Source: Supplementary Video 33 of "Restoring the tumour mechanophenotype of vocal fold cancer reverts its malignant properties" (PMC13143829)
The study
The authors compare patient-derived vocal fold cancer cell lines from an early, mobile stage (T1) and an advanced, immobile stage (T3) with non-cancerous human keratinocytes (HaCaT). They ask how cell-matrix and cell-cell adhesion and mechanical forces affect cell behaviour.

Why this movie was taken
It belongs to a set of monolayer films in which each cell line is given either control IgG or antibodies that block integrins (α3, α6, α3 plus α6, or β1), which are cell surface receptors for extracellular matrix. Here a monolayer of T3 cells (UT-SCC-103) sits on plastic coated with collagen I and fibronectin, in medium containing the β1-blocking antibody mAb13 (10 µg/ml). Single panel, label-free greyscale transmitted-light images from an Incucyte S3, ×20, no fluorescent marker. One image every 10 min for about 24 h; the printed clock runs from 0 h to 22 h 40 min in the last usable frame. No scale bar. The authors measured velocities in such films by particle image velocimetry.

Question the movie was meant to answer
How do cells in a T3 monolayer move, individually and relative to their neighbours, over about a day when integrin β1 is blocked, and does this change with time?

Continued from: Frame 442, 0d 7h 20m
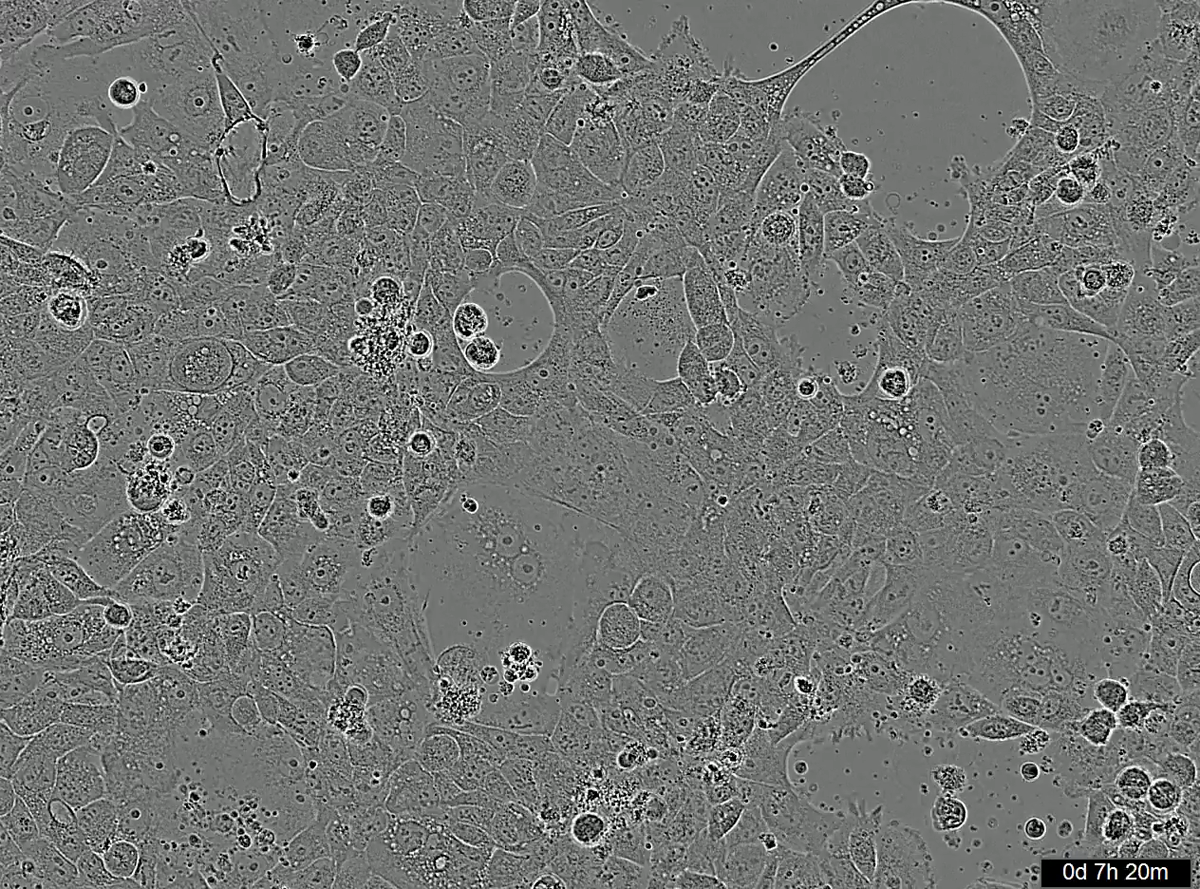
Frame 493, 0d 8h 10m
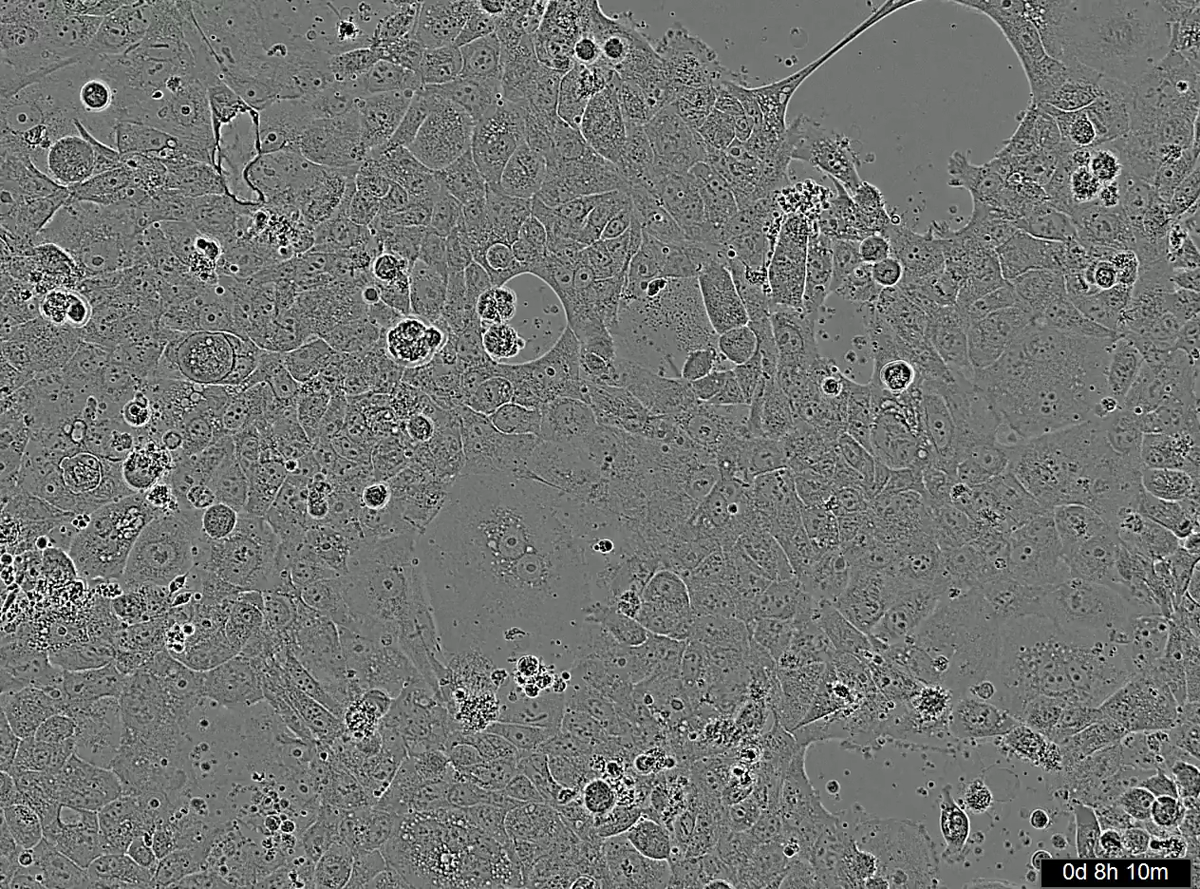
The sheet absorbs more cell death while still dividing, and neither breaks it. At the left edge, a patch of flat cells breaks into dense blebs across its footprint by 7 h 30 min, and a cell on the central bridge does the same. Both patches persist without opening holes, probably because neighbours stay joined around or beneath them. Left of the round hole, the remains of the collapsed giant gather into a tight ball by 8 h, as expected of material no longer anchored.

At the top of the sheet, a round cell becomes two by 8 h. The spiky and lobed cells toward the lower right largely flatten, further favouring mitosis over failing grip. The pair in the round hole instead becomes lumpy, which makes death likelier.

Left of centre, the vesicle-filled cell that drew up into an oval at about 4 h still has not divided; it lies inside a smooth ring, cupped by a crescent-shaped profile. This could be a cell within a cell: in other epithelial cells, matrix detachment can promote such engulfment (entosis). A vacuole or overlying cell would look similar.

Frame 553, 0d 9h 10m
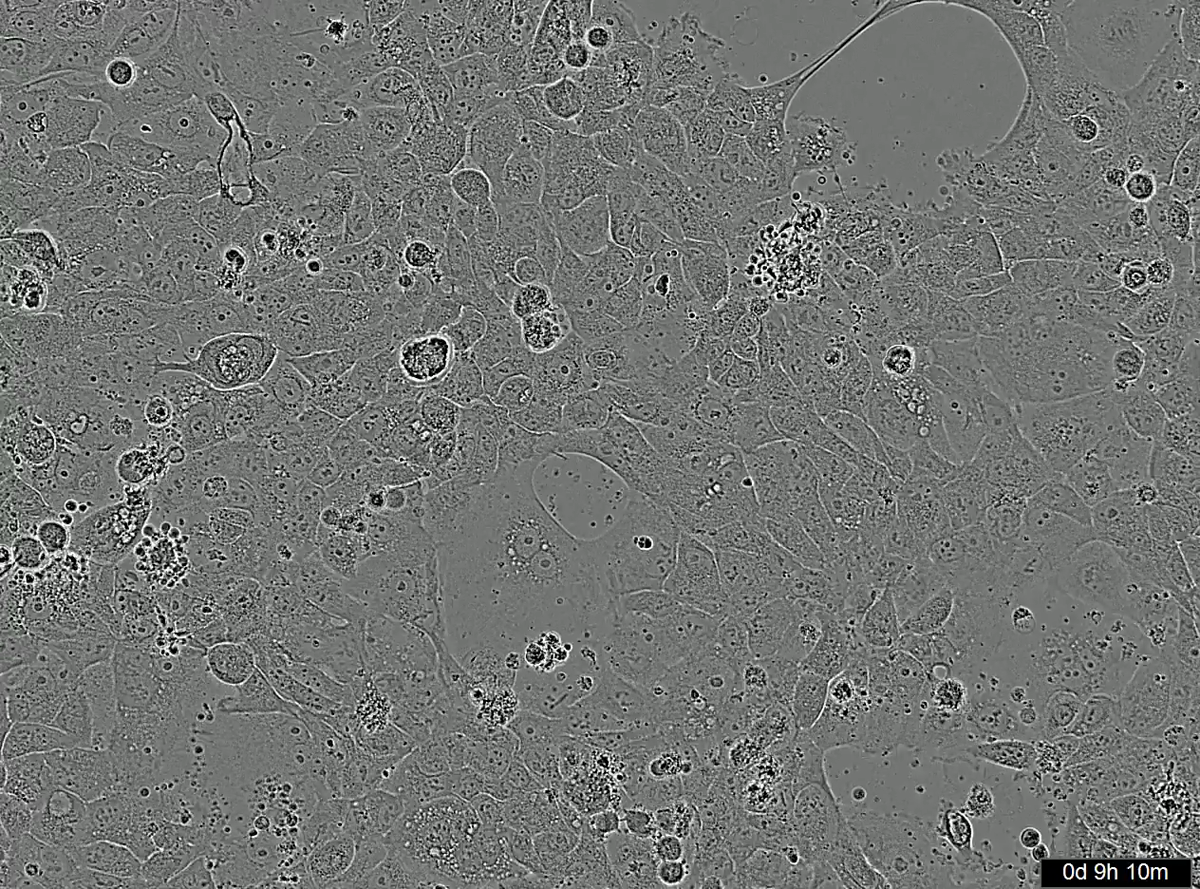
The sheet seals one opening while a new one appears, so closure still works under β1 blockade but does not last everywhere. The rim of the round hole sweeps in from 8 h 20 min and wraps the dying pair by about 9 h 10 min, leaving the remains on almost fully covered substrate. Its smooth, even rim could reflect actomyosin purse-string closure, which in other epithelia can close gaps over non-adhesive surfaces (PMC4309897). Crawling could contribute, as it does along the largest gap's lower margin, where ruffled cells advance while the tethering strand stays taut.

Below centre, a second giant cell, very flat and with two nuclei, has lain in the sheet since about 3 h. Beside it a smooth, elliptical opening appears between 8 h 50 min and 9 h and widens by 9 h 10 min, suggesting abrupt recoil of a tensed contact.

On the central bridge, blebbing spreads into an adjacent elongated cell by 8 h 40 min, again without a tear. Toward the left edge, a flat cell rounds over about half an hour, then blebs by 9 h 10 min; death or blebbing division both fit. The possible cell-in-cell loses its clear ring and pulls into a tailed cell, leaving entosis unsupported.

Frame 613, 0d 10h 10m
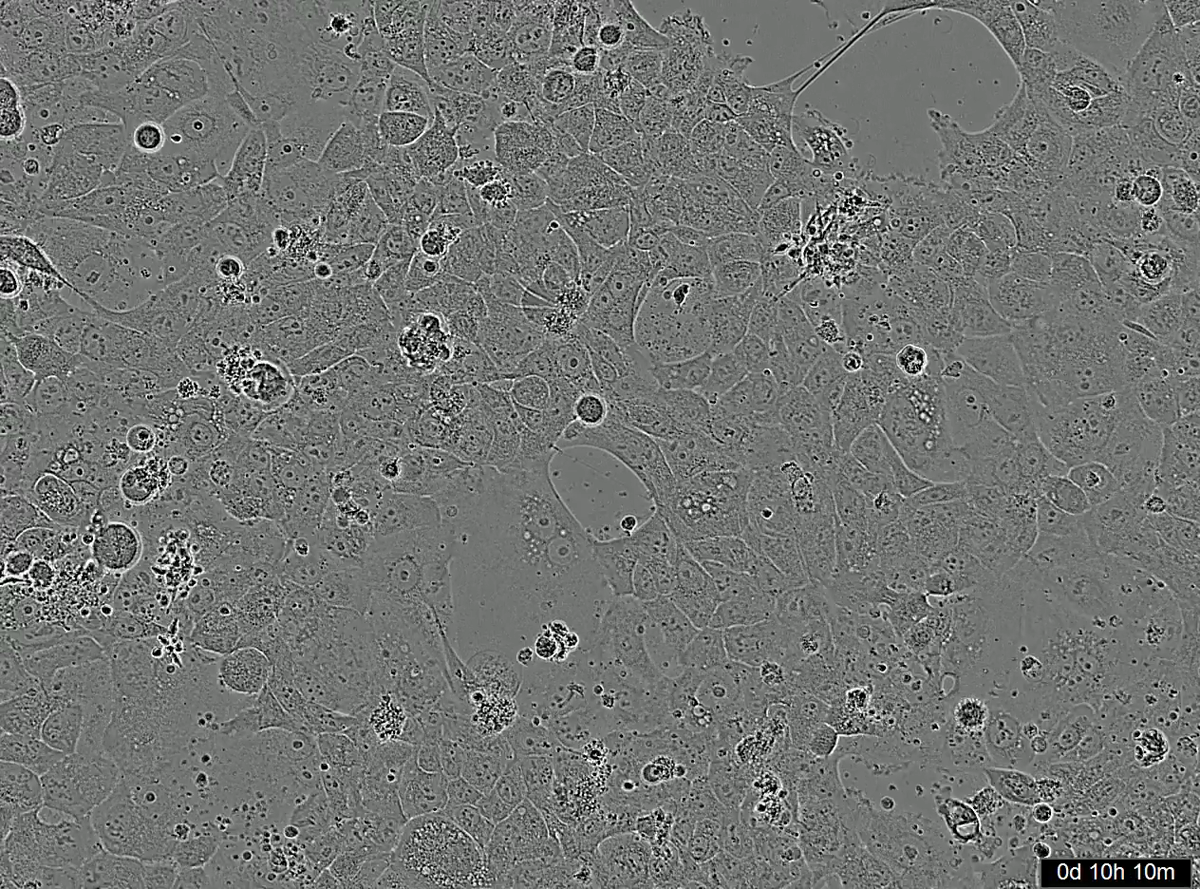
The sheet loses more cells without tearing, while its openings change mainly by shifting position. Left of centre, the tailed cell that followed the supposed cell-in-cell shortens and rounds by 9 h 40 min, then abruptly becomes a smaller body with a mass of blebs by 9 h 50 min and does not re-spread. Apoptosis is likelier than division, and neighbours remain continuous around or beneath it. Where the round hole closed by about 9 h 20 min, the trapped pair merges and breaks into granules by 10 h, confirming that it never re-spread. The earlier blebbing cell nearer the left edge also stays unspread, favouring death. Below it, a granular cell rounds into a large sphere by about 9 h 40 min and remains so, consistent with mitosis or lost grip.

Beside the binucleate giant, the new opening widens until about 9 h 30 min, then holds: its rims are smooth and taut but neither seal nor tear further, suggesting protrusion and tension nearly cancel. A cell on its upper rim draws into a sphere by 9 h 50 min. At the largest gap, a ruffled cell crawls in from the right while the strand holds, so traction persists despite β1 blockade.

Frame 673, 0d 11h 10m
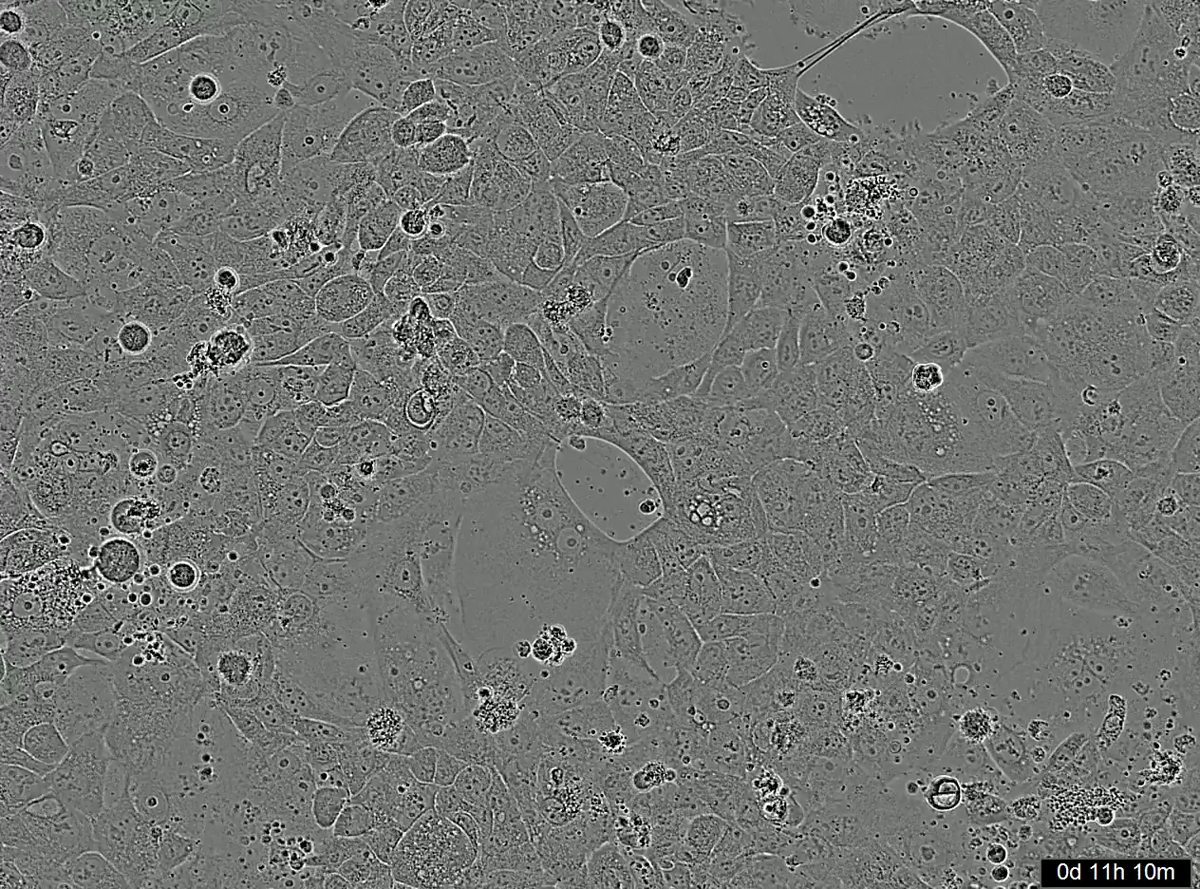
The sheet keeps advancing over bare substrate, and some rounded cells prove to be dividing rather than losing grip. The lower-right gap, present from the start and narrowing for hours behind ruffled lamellae, is a slit by 10 h 30 min and covered by about 11 h. Along the largest gap, cells of the lower margin advance until the ruffled protrusion merges into a smoother rim, while the strand still holds. Residual integrin traction plus junction-linked tension could explain both.

The sphere on the upper rim of the binucleate giant's opening becomes two by 10 h 40 min, and the daughters settle into that rim by 11 h 10 min without releasing the balance there. An oval cell toward the upper left also divides by 10 h 40 min. Above, neighbours draw back from about 10 h 10 min around a pale, granule-strewn area with a curved rim. It could be a very flat cell being uncovered or littered substrate.

At the left, one flat cell becomes spiky, then spherical, between 10 h 30 and 10 h 50 min; mitotic entry or detachment remains possible. The large lower-left sphere still has not divided, making ordinary mitosis less likely. The collapsed tailed cell condenses further and is carried along, supporting death.

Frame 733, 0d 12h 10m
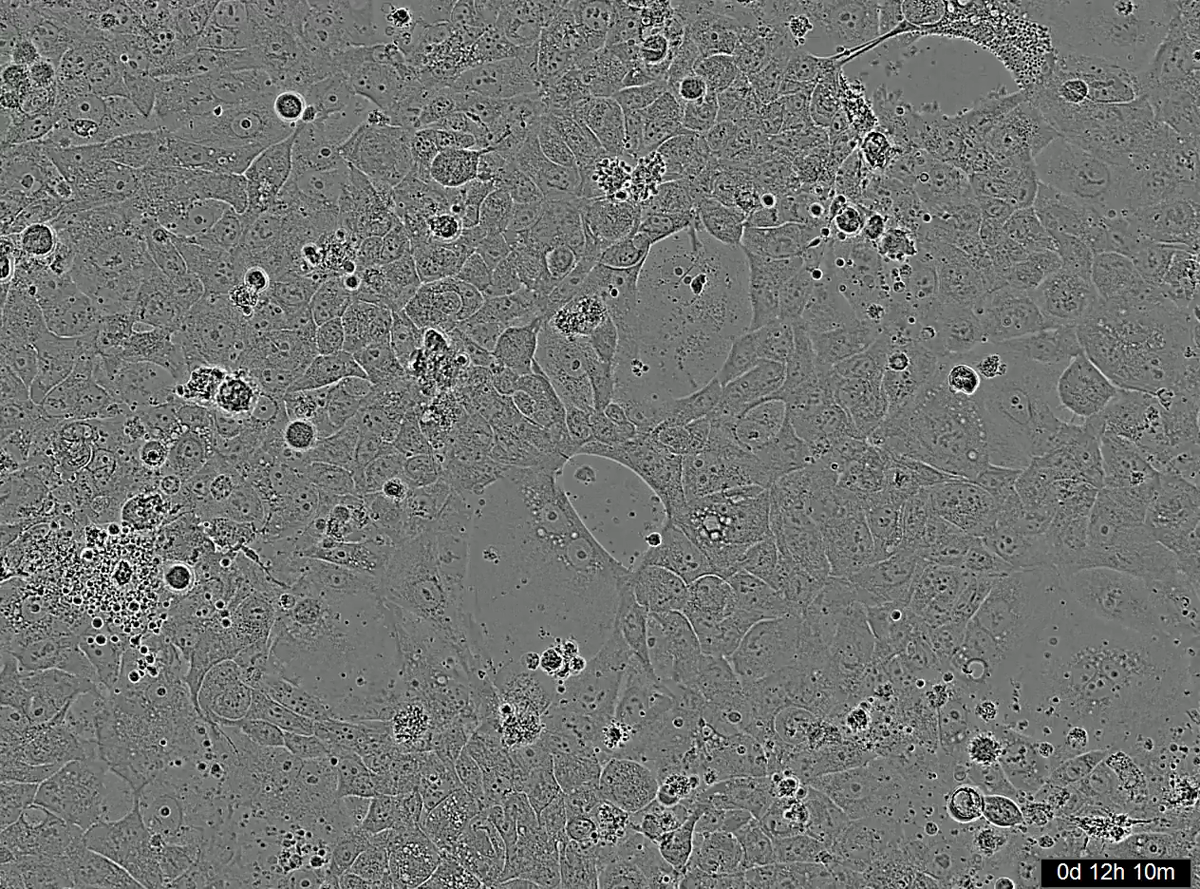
Division and death now separate two cells I had left ambiguous. At the left, the sphere formed from the spiky cell splits between 11 h 20 and 11 h 30 min; both daughters send out pointed processes by 11 h 40 min and flatten by 12 h, so post-mitotic re-spreading remains quick under β1 blockade. The large lower-left sphere instead bursts into granular fragments by 11 h 30 min, supporting death after prolonged rounding, although this cannot show whether lost grip caused it. The rounded cell at the left edge has neither divided nor re-spread.

Blebbing also appears in the upper sheet at 11 h 40 min and condenses into two clumps without opening a hole. At the largest gap, the stretched arch-shaped rim cell blebs densely between 12 h and 12 h 10 min, probably dying, yet the rim and strand hold. Opposite it, the lower margin advances with an irregular, ruffled edge, so residual traction still helps closure. Neighbours meanwhile keep withdrawing from the pale, granule-strewn area, their borders stretched around it, while the giant's opening changes little. Tension thus wins at one site and is balanced at the other.

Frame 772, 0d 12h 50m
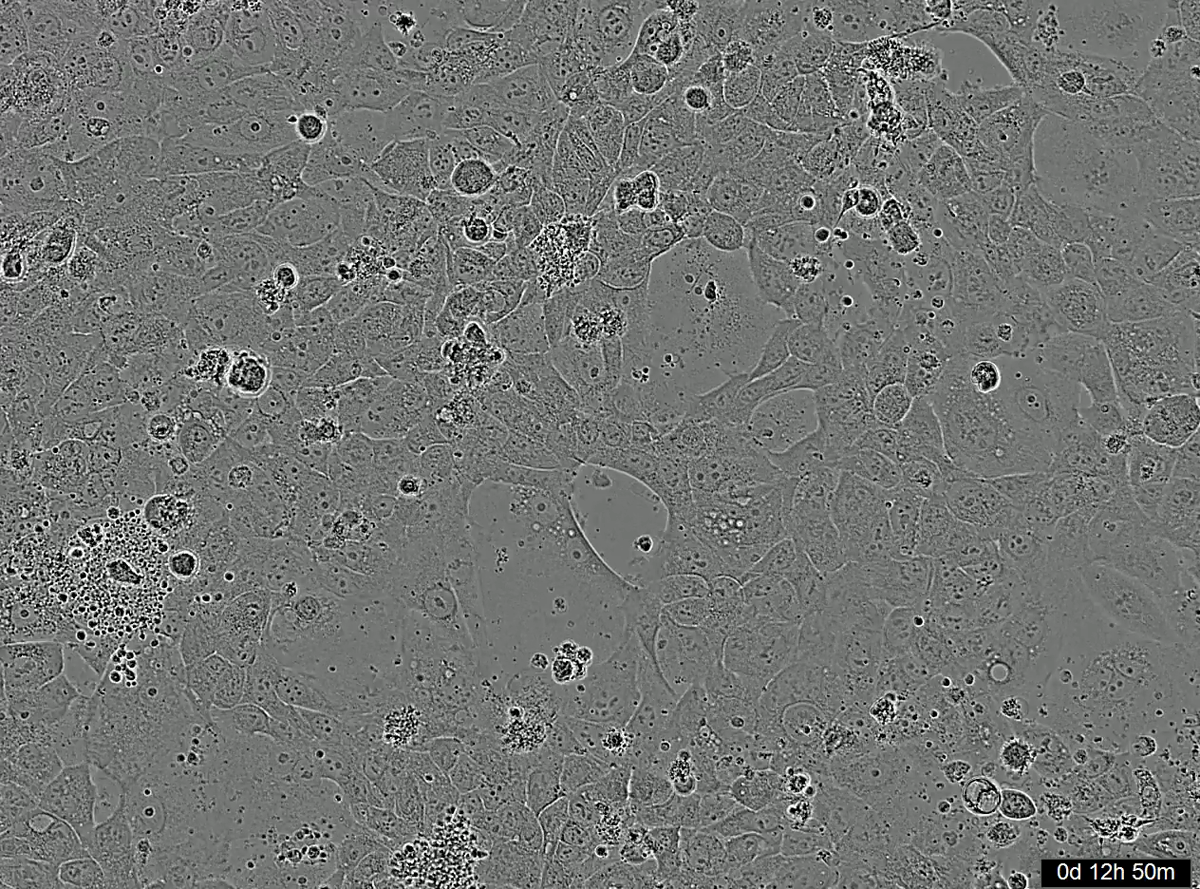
The sheet loses its dying rim cell but keeps the largest gap bordered, because intact cells already lie behind it. The blebbing arch stays stretched until 12 h 40 min, then collapses by 12 h 50 min into a clump toward its strand end. So fast a shift suggests elastic recoil once its far attachment fails. The gap does not tear wider; it is smaller, as the lower margin has kept advancing, so traction continues under β1 blockade.

Blebbing meanwhile becomes more frequent. A sphere left of centre breaks into blebbed clumps by 12 h 20 min, and flat cells in the upper sheet and at the bottom bleb across their footprints by about 12 h 30 min, probably dying. None opens a hole, again suggesting neighbours stay joined around or beneath them. The two earlier upper-sheet clumps condense into paired, smoother bodies, so blebbing division remains possible unless they fail to re-spread. Nearby, an oval cell rounds smoothly, consistent with mitotic entry.

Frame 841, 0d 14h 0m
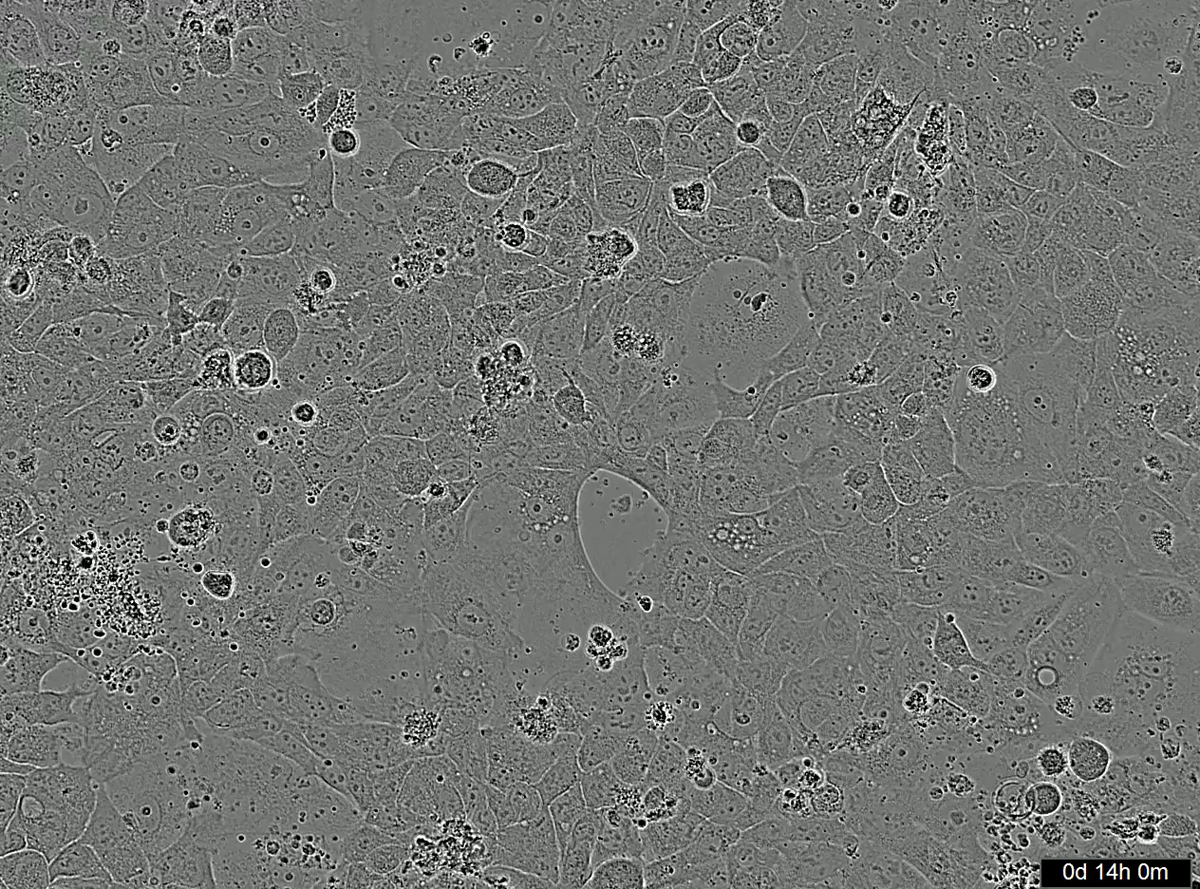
The sheet now seals its largest gap. Cells from the lower margin reduce it to a small lens by 13 h 10 min and cover it by about 13 h 30 min, so β1 blockade does not prevent closure; only the control could say whether it slows it. The upper-middle sheet shifts together toward the right, carrying its dead remains, while the large spread cell on the right barely moves. Junctions probably share that motion, and neighbours crowd in around a thin, debris-strewn area that is either a flat cell or littered substrate. The giant's opening stays nearly unchanged.

The paired clumps in the upper sheet have not re-spread, so death is now likelier than blebbing division. In the upper right, a cell splits into two round daughters by 13 h 10 min that flatten by about 13 h 30 min. Right of centre, a large sphere that rounded at about 13 h instead blebs violently at 13 h 40 min, forms two unequal bodies by 13 h 50 min and begins to flatten by 14 h, consistent with blebbing division. Above the thin area, a flat cell draws into a lens shape from about 13 h 30 min, perhaps entering mitosis or losing grip.

